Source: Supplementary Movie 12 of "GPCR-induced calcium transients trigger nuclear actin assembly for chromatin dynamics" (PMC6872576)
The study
The authors film actin in living NIH3T3 mouse fibroblasts treated with receptor ligands or drugs that raise calcium, and test whether the formin INF2 has a role in any nuclear actin response.

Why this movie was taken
It is the control arm of an INF2 knockdown-and-rescue experiment. Cells stably express nAC-GFP (gray), an anti-actin nanobody with a nuclear localization sequence. They were transfected with AC-mCherry-NES (red), an actin probe with a nuclear export signal that reports cytoplasmic actin, plus BFP alone and a non-targeting control siRNA tagged with AlexaFluor 647. BFP (green) and siRNA (magenta) do not appear in the frames seen. The stimulus is the calcium ionophore A23187 (750 nM), inferred from the series order; sister movies have drug added at time zero. Left: gray channel alone; right: gray and red merged. Live confocal imaging; the clock runs 00:00 to 02:35, apparently min:s, about 5 s per frame. Scale bar probably 20 µm, as in sister movies.

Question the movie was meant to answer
Does the actin signal in the nucleus or cytoplasm of control cells change after stimulation, and if so when, where and in which cells?

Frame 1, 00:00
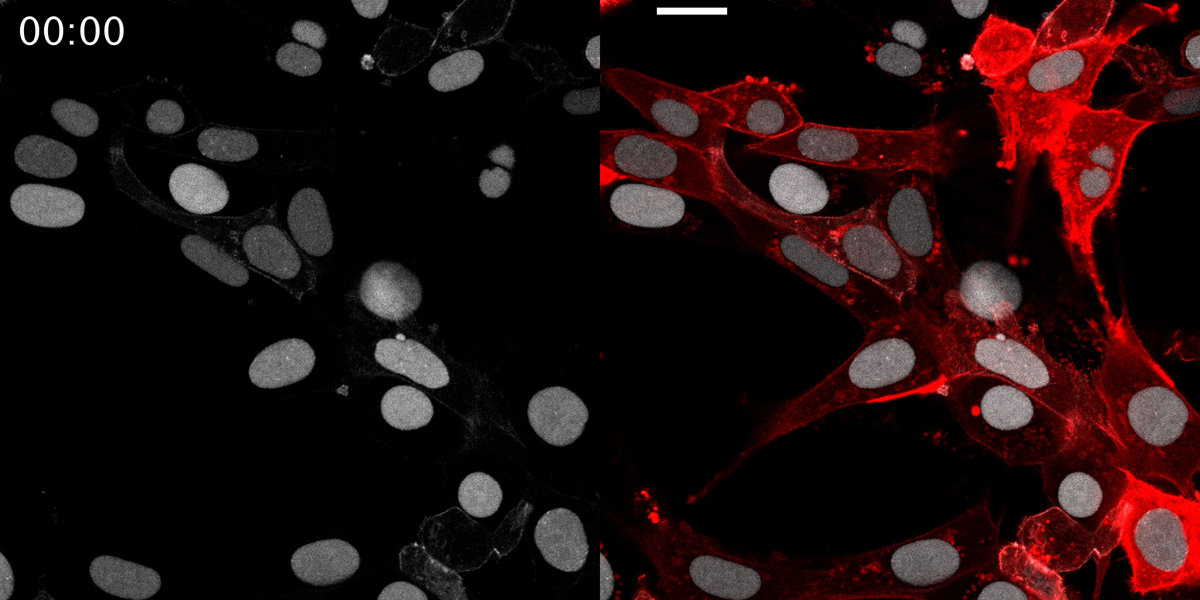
These NIH3T3 fibroblasts hold actin in two compartments separated by the nuclear envelope, each with its own reporter. nAC-GFP is a nanobody kept in the nucleus by its localization signal, and AC-mCherry-NES is kept out. Both bind actin, so a local gain in signal would suggest filaments assembling there, whereas an even glow is mostly diffuse probe, free or bound to actin monomers. In other work, raised calcium activates the formin INF2, a filament nucleator and elongator whose ER-anchored form lies close to the nucleus, and cells briefly build perinuclear actin while cortical actin declines. A23187 would carry calcium across membranes without a receptor. With non-targeting siRNA, INF2 should still be present, so this arm shows the intact response.

At 00:00 the cells look unstimulated. nAC-GFP fills most nuclei smoothly, with a few small puncta but no filament network or bright rim at the envelope. AC-mCherry-NES marks cell edges, fine protrusions, bundles and cytoplasmic spots, with no consistent perinuclear ring. Its brightness varies greatly between cells, probably reflecting uneven transfection, so each cell must be compared with itself. A few cells also show nAC-GFP along their edges, presumably probe that escaped import and bound cortical actin. One large, blurred nucleus probably belongs to a rounded cell above the focal plane.

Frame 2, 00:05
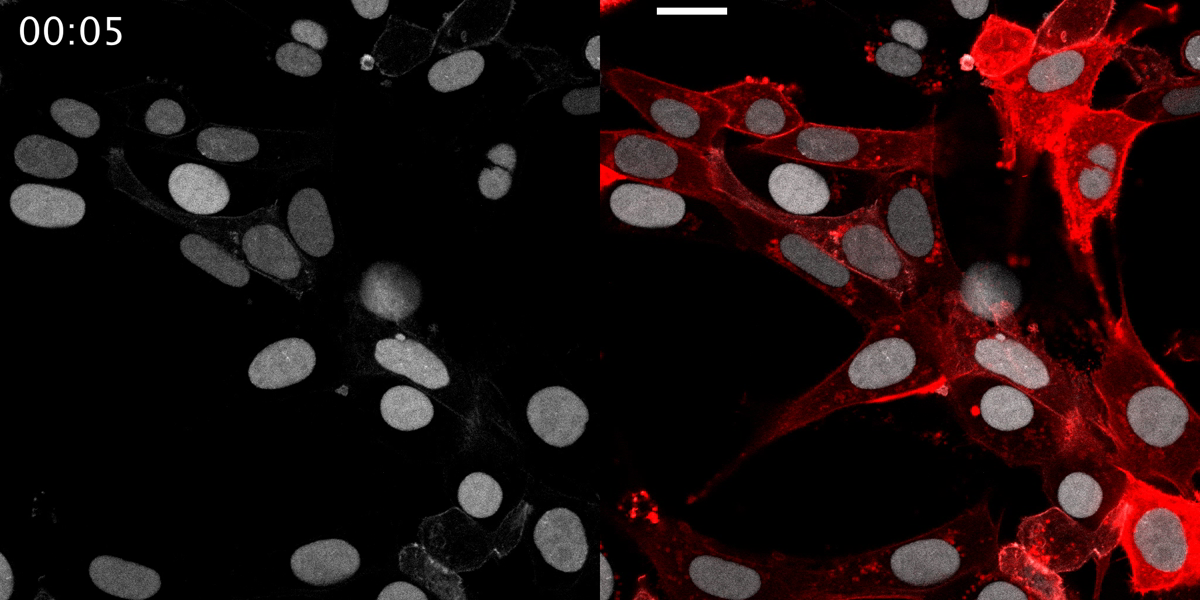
The fibroblasts have not visibly answered the stimulus yet. nAC-GFP remains smooth inside nearly all nuclei, with the same few puncta and no new filaments or rim at the envelope, and AC-mCherry-NES still marks the same edges, bundles and spots without a perinuclear ring. If ionophore went in at time zero, as in the sister movies, five seconds may be too short for it to mix, enter membranes and raise calcium far enough to drive actin assembly. The frames carry no calcium reporter, so they cannot tell a delay in calcium from a delay in actin.

The small differences look like a slight focus shift: the large blurred nucleus dims, while a faint cytoplasmic actin streak appears across the elongated nucleus beside it. That streak probably belongs to actin lying over or under the nucleus, so it should not be counted as nuclear assembly. This frame therefore serves as a second baseline.

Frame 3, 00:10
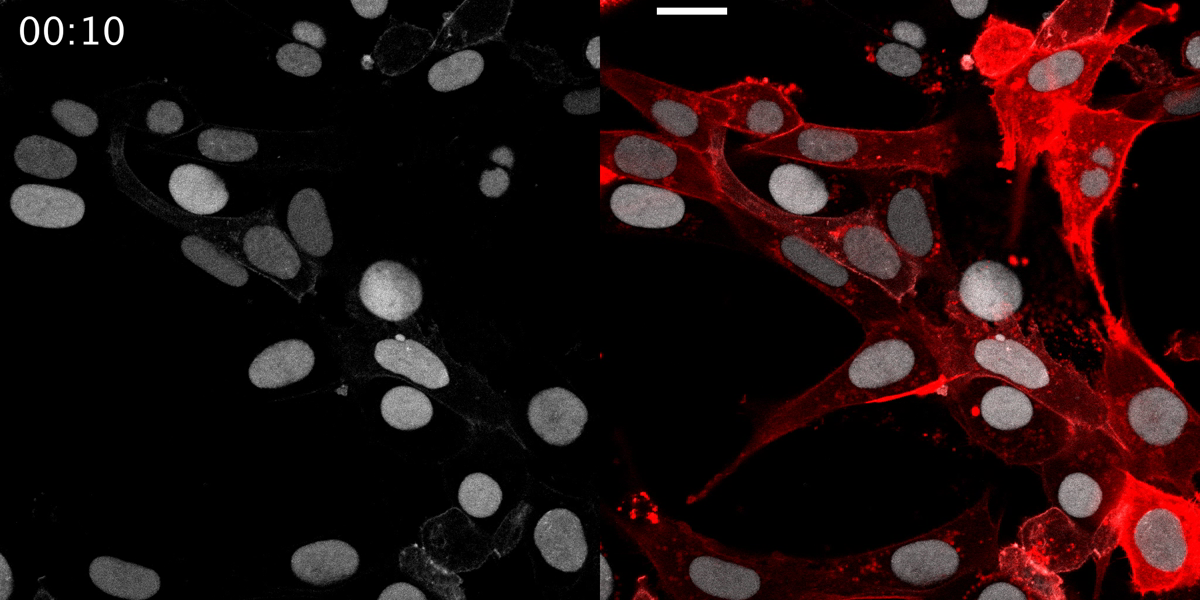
The fibroblasts still show no actin response to the ionophore that can be separated from a change in optical section. nAC-GFP stays smooth inside the nuclei, with no filaments or rim at the envelope, and AC-mCherry-NES has not gathered into perinuclear rings or left the cell edges.

The differences fit a further focus shift. The large blurred nucleus is now sharp and bright across its whole area, while one lobe of the paired nucleus in a strongly expressing cell looks smaller. Fine edge spikes and scattered spots between cells, probably protrusions and remnants on the substrate, also become clearer, suggesting a plane nearer the coverslip. If so, my earlier guess that the large nucleus lay above focus is doubtful. The actin streak across the elongated nucleus has gone, supporting its reading as cytoplasmic actin, probably over the nucleus. Calcium may not yet have risen enough to engage INF2.

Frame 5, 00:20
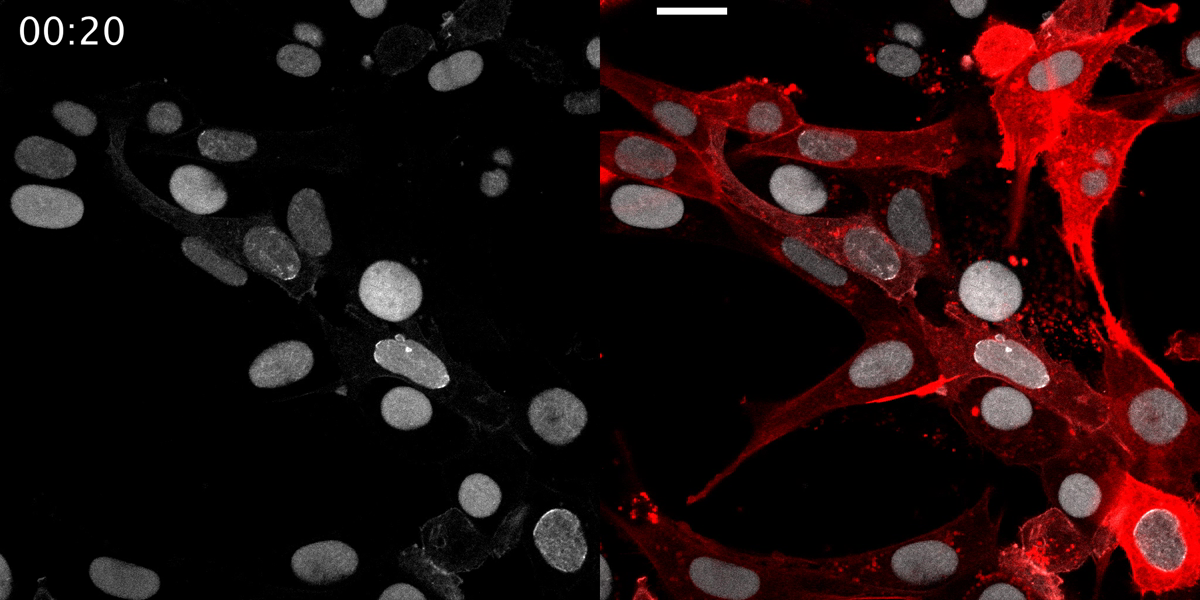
Actin is now assembling in many nuclei while the cortex comes apart. The nucleus of the brightly AC-mCherry-NES-positive cell near the lower edge responds most strongly at 00:15, with a rim and mottled interior. The nucleus of the fibroblast with cortical nAC-GFP lights up at one end, and the elongated nucleus at both ends, with bright arcs and spots by 00:20. The small body beside the elongated nucleus, possibly a micronucleus or bleb, gains a rim too. The long upper cell's nucleus and several neighbours turn granular, whereas others, including the large round nucleus, stay smooth. Focus is still drifting, but drift alone would not build rims and granules in only some nuclei. Nucleation by a calcium-activated formin would fit; related work places INF2 at the inner nuclear membrane (PMC11549082), but this control arm cannot identify it.

In the upper cells outlined by cortical nAC-GFP, the sharp edge line breaks up between 00:10 and 00:20 and the probe spreads through the cell body without an overall loss of signal. That looks like cortical actin disassembling as other work describes after calcium entry (PMC5140269). No distinct AC-mCherry-NES ring matches the nuclear rims yet.

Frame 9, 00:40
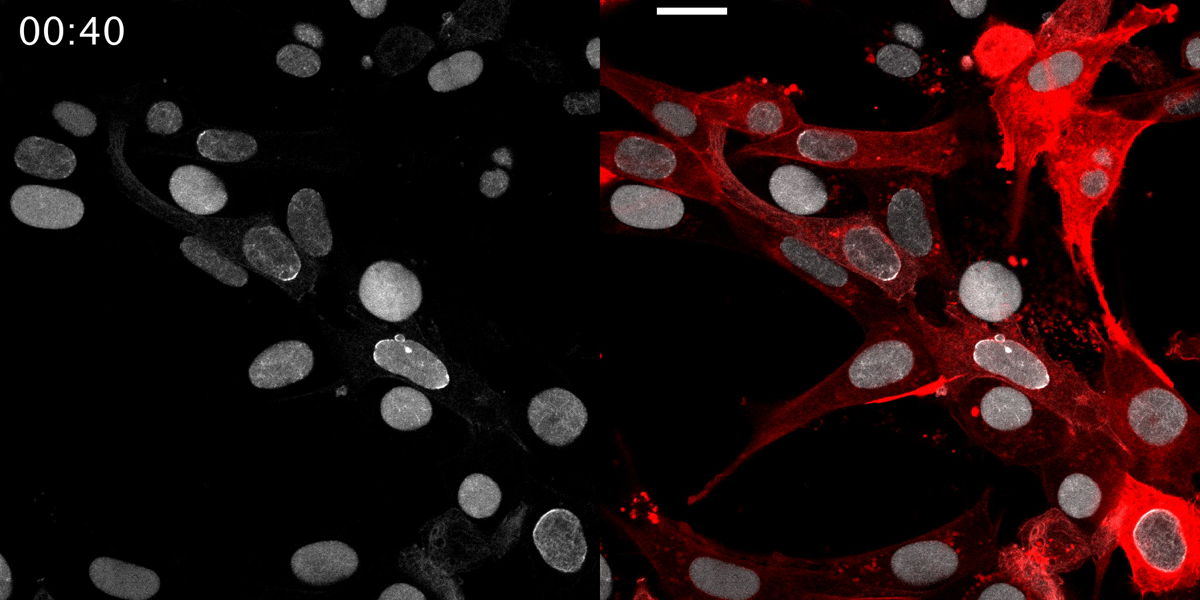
The nuclear actin response is maturing and recruiting more cells. In the early responders nAC-GFP sits in more continuous rims along the envelope, while granules and short strands still fill the interior. The long upper cell's nucleus has gained a rim at one end, and more than half of the nuclei are now mottled, some with partial rims. Between the filaments the nucleoplasm darkens, by about a quarter in the bright cell near the lower edge and less in smooth nuclei, as expected if filaments draw probe and actin out of the diffuse pool. The large round nucleus gains no granules or rim. Staggered onset probably reflects uneven ionophore entry or calcium thresholds.

The cytoplasm is reorganizing too. The nAC-GFP-marked cortex finishes fading in the upper cells and now fades in those near the lower edge, including the bright junction between two of them. AC-mCherry-NES gathers around the nuclei of the fibroblast with cortical nAC-GFP and the paired-nuclei cell. This resembles the INF2-driven shift from cortex to perinuclear region seen in other cells (PMC5140269). The cytoplasmic gain lies outside the envelope, so the sharp nAC-GFP rims probably lie just inside it.

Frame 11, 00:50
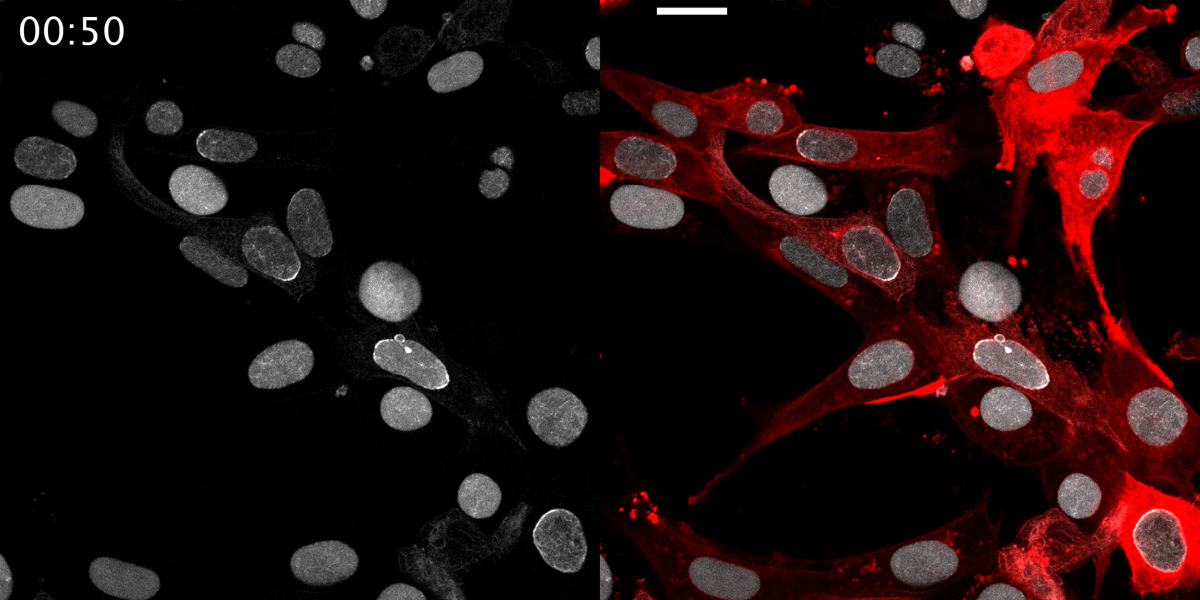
The nuclear actin response is now consolidating at the envelope rather than spreading through the nuclei. In the early responders, nAC-GFP rims stay bright or strengthen through 00:45 and 00:50. The long upper cell's rim extends further around its nucleus, and the dim oval nucleus beside the cortical nAC-GFP cell keeps a thin, partial edge. This suggests that filaments are being made or retained mainly just inside the envelope, with assembly at least keeping pace with loss, though total signal cannot reveal turnover. Several other nuclei stay finely mottled and the large round one lacks filaments, so the cell-to-cell differences persist.

Cytoplasmic actin is settling around nuclei as well. In the paired-nuclei cell, AC-mCherry-NES forms a bright cuff around and between the two nuclei, and a thin line follows the nucleus of the fibroblast with cortical nAC-GFP. An upper cell that lost its cortical nAC-GFP line now shows an arc around its dark nucleus, presumably cytoplasmic actin bound by probe outside the nucleus. The rounded, strongly expressing cell is less uniform, with a darker centre. Both faces of the envelope therefore gain actin, but not equally in every cell.

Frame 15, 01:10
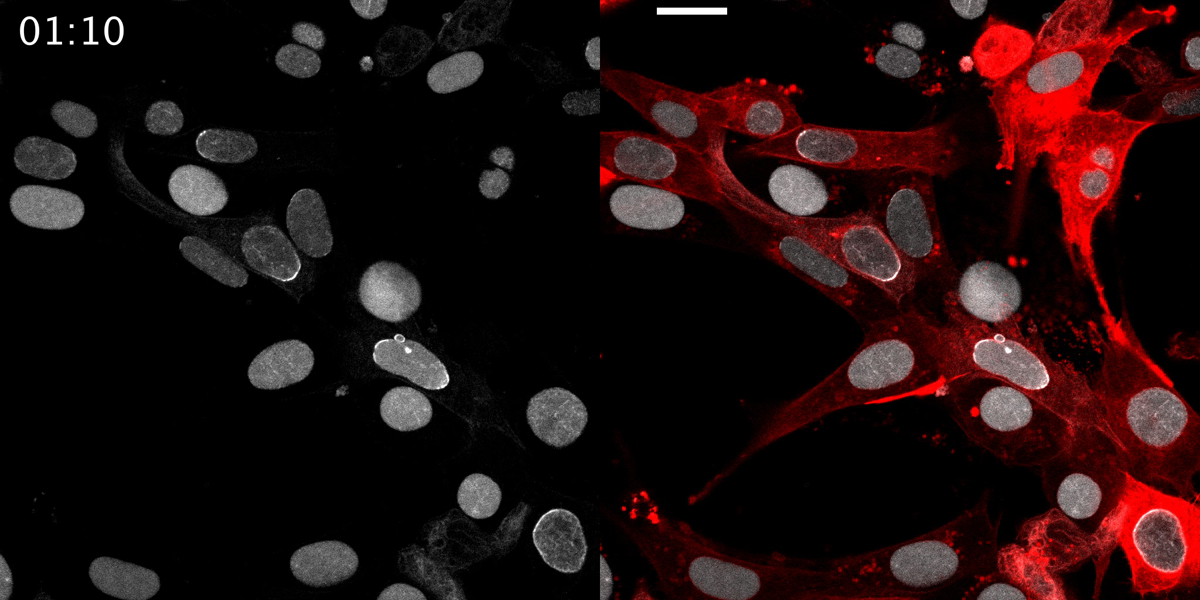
The nuclear actin response now divides by strength. The early responders hold their envelope rims or still strengthen them slightly over these 20 seconds: nAC-GFP stays bright around the elongated nucleus and its small neighbouring body, the fibroblast with cortical nAC-GFP keeps a strong arc at one end, and the bright cell near the lower edge has a nearly complete rim. The weaker, mottled nuclei are already beginning to smooth, including the dim oval nucleus beside the cortical nAC-GFP cell, although it keeps a thin edge. No new nucleus converts to a full rim. Interior filaments may turn over faster or lose nucleation sooner than those at the envelope, but the movie measures neither calcium nor turnover.

In the paired-nuclei cell, AC-mCherry-NES now makes a clear cuff around both nuclei and between them, while its edges and tail stay bright. A thin cytoplasmic line also hugs the nucleus of the fibroblast with cortical nAC-GFP. In cells near the lower edge, whose cortical nAC-GFP faded, long looping strands cross the cell body. Cytoplasmic actin thus remains redistributed toward the cell interior.

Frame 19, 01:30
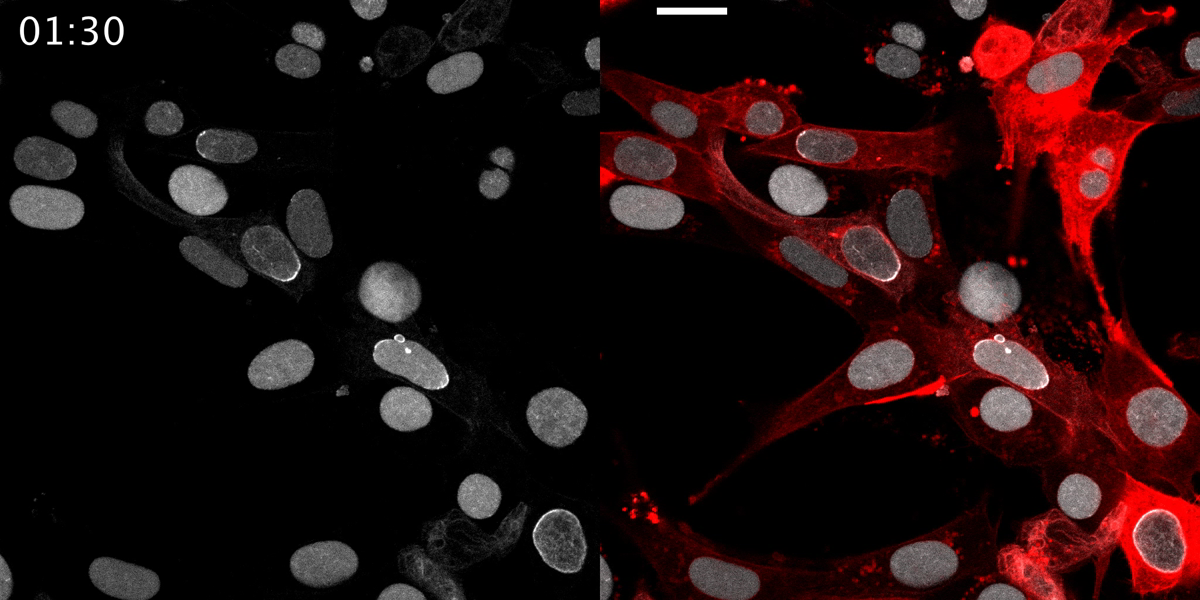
Nuclear actin is starting to come down in most cells while the strongest responders still hold. Mottled nuclei have largely returned to an even nAC-GFP signal, and the dim oval nucleus beside the cortical nAC-GFP cell loses most of its thin edge. The elongated nucleus and the long upper cell's nucleus keep visible but slightly weaker rims. The bright cell near the lower edge and the fibroblast with cortical nAC-GFP instead have rims as strong as before or slightly stronger. Disassembly therefore overtakes assembly at different times in different nuclei, probably earliest where fewer filaments formed. The large round nucleus still shows no filaments.

Cytoplasmic actin remains close around several nuclei. AC-mCherry-NES forms a thin line hugging the nucleus of the fibroblast with cortical nAC-GFP and parts of the elongated nucleus, and the cuff in the paired-nuclei cell persists. Actin may thus line both faces of the envelope, with the outer layer possibly built by ER-anchored INF2, although a line this thin is close to the optical resolution. In the cuff, persistence beside smoothing nuclei suggests that the two pools are not strictly coupled.

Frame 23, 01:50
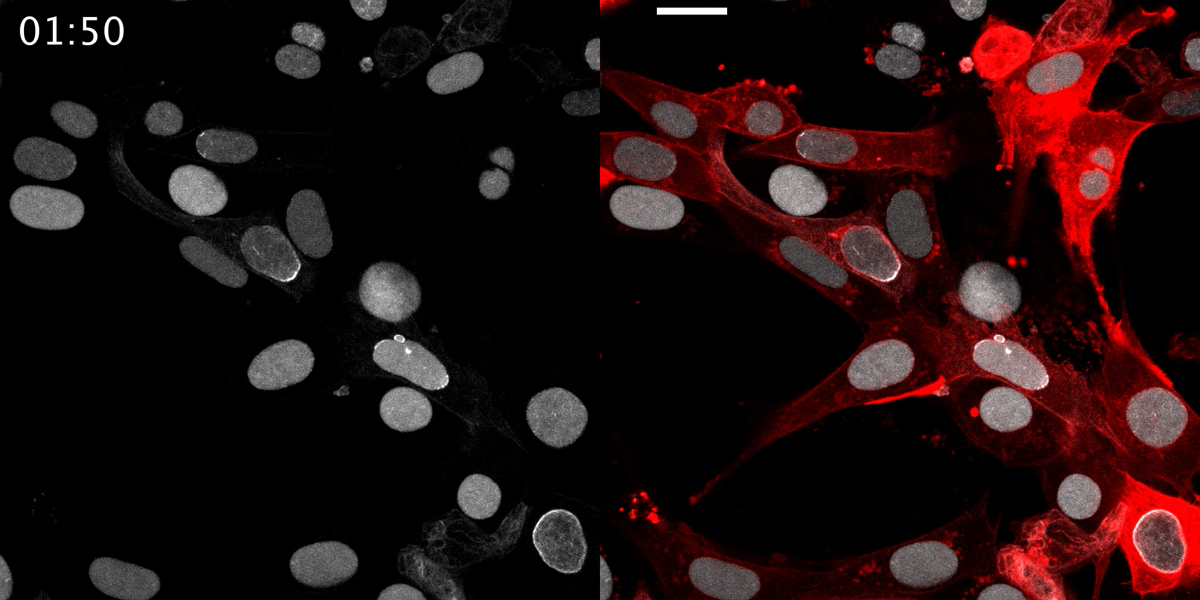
Disassembly now reaches the rims of some early responders. The elongated nucleus loses rim continuity gradually, leaving brighter patches at its ends, and the long upper cell's rim thins markedly. The dim oval nucleus beside the cortical nAC-GFP cell has lost its edge. As the rims fade, nAC-GFP in the nucleoplasm brightens toward its starting level. Bleaching would not do that; it fits filaments dissolving and returning actin-bound probe to the diffuse pool. Filament loss probably now exceeds assembly, as would happen if calcium or formin activity were falling, but neither is measured.

The decline is uneven. The bright cell near the lower edge still has an almost complete, undimmed rim, while the fibroblast with cortical nAC-GFP keeps its end arc and a fine internal strand. The large round nucleus shows no filaments. AC-mCherry-NES still hugs several nuclei, including the paired ones, and cell edges persist, so there is no clear cortical recovery alongside the nuclear thinning.

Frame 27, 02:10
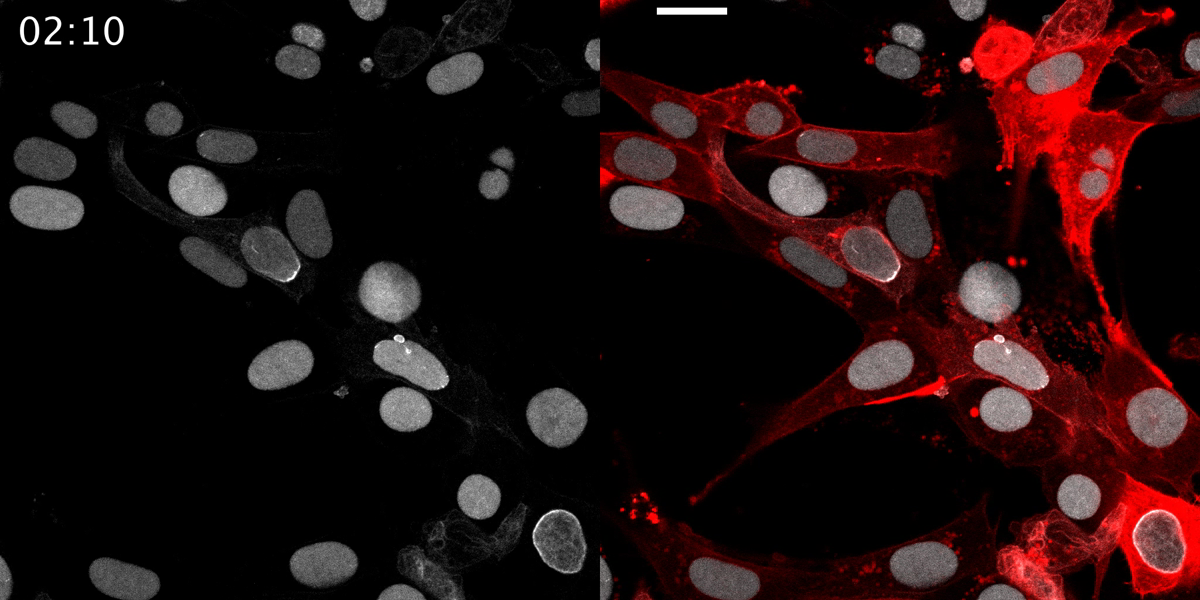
The nuclear actin response is now clearly disassembling, at a different pace in each cell. The long upper cell's nucleus loses most of its nAC-GFP rim and looks almost as smooth as before stimulation. The elongated nucleus keeps only a thin, broken edge with small patches at its lower end; its internal spot shrinks, while the small body beside it becomes brighter. The fibroblast with cortical nAC-GFP retains a narrower end arc and a faint internal strand, while the bright cell near the lower edge still has a nearly complete rim. Because nucleoplasmic signal continues to rise as rims thin, net filament loss is a better explanation than focus or bleaching, probably as calcium-driven nucleation wanes.

Cytoplasmic actin begins to reverse too. In the paired-nuclei cell the AC-mCherry-NES cuff around the nuclei thins while the cell borders look sharper, and some upper cells' borders are also clearer. This may be early cortical recovery, as follows calcium-triggered actin resetting in other work (PMC5140269), but the edge gain is small. The large round nucleus remains without filaments.

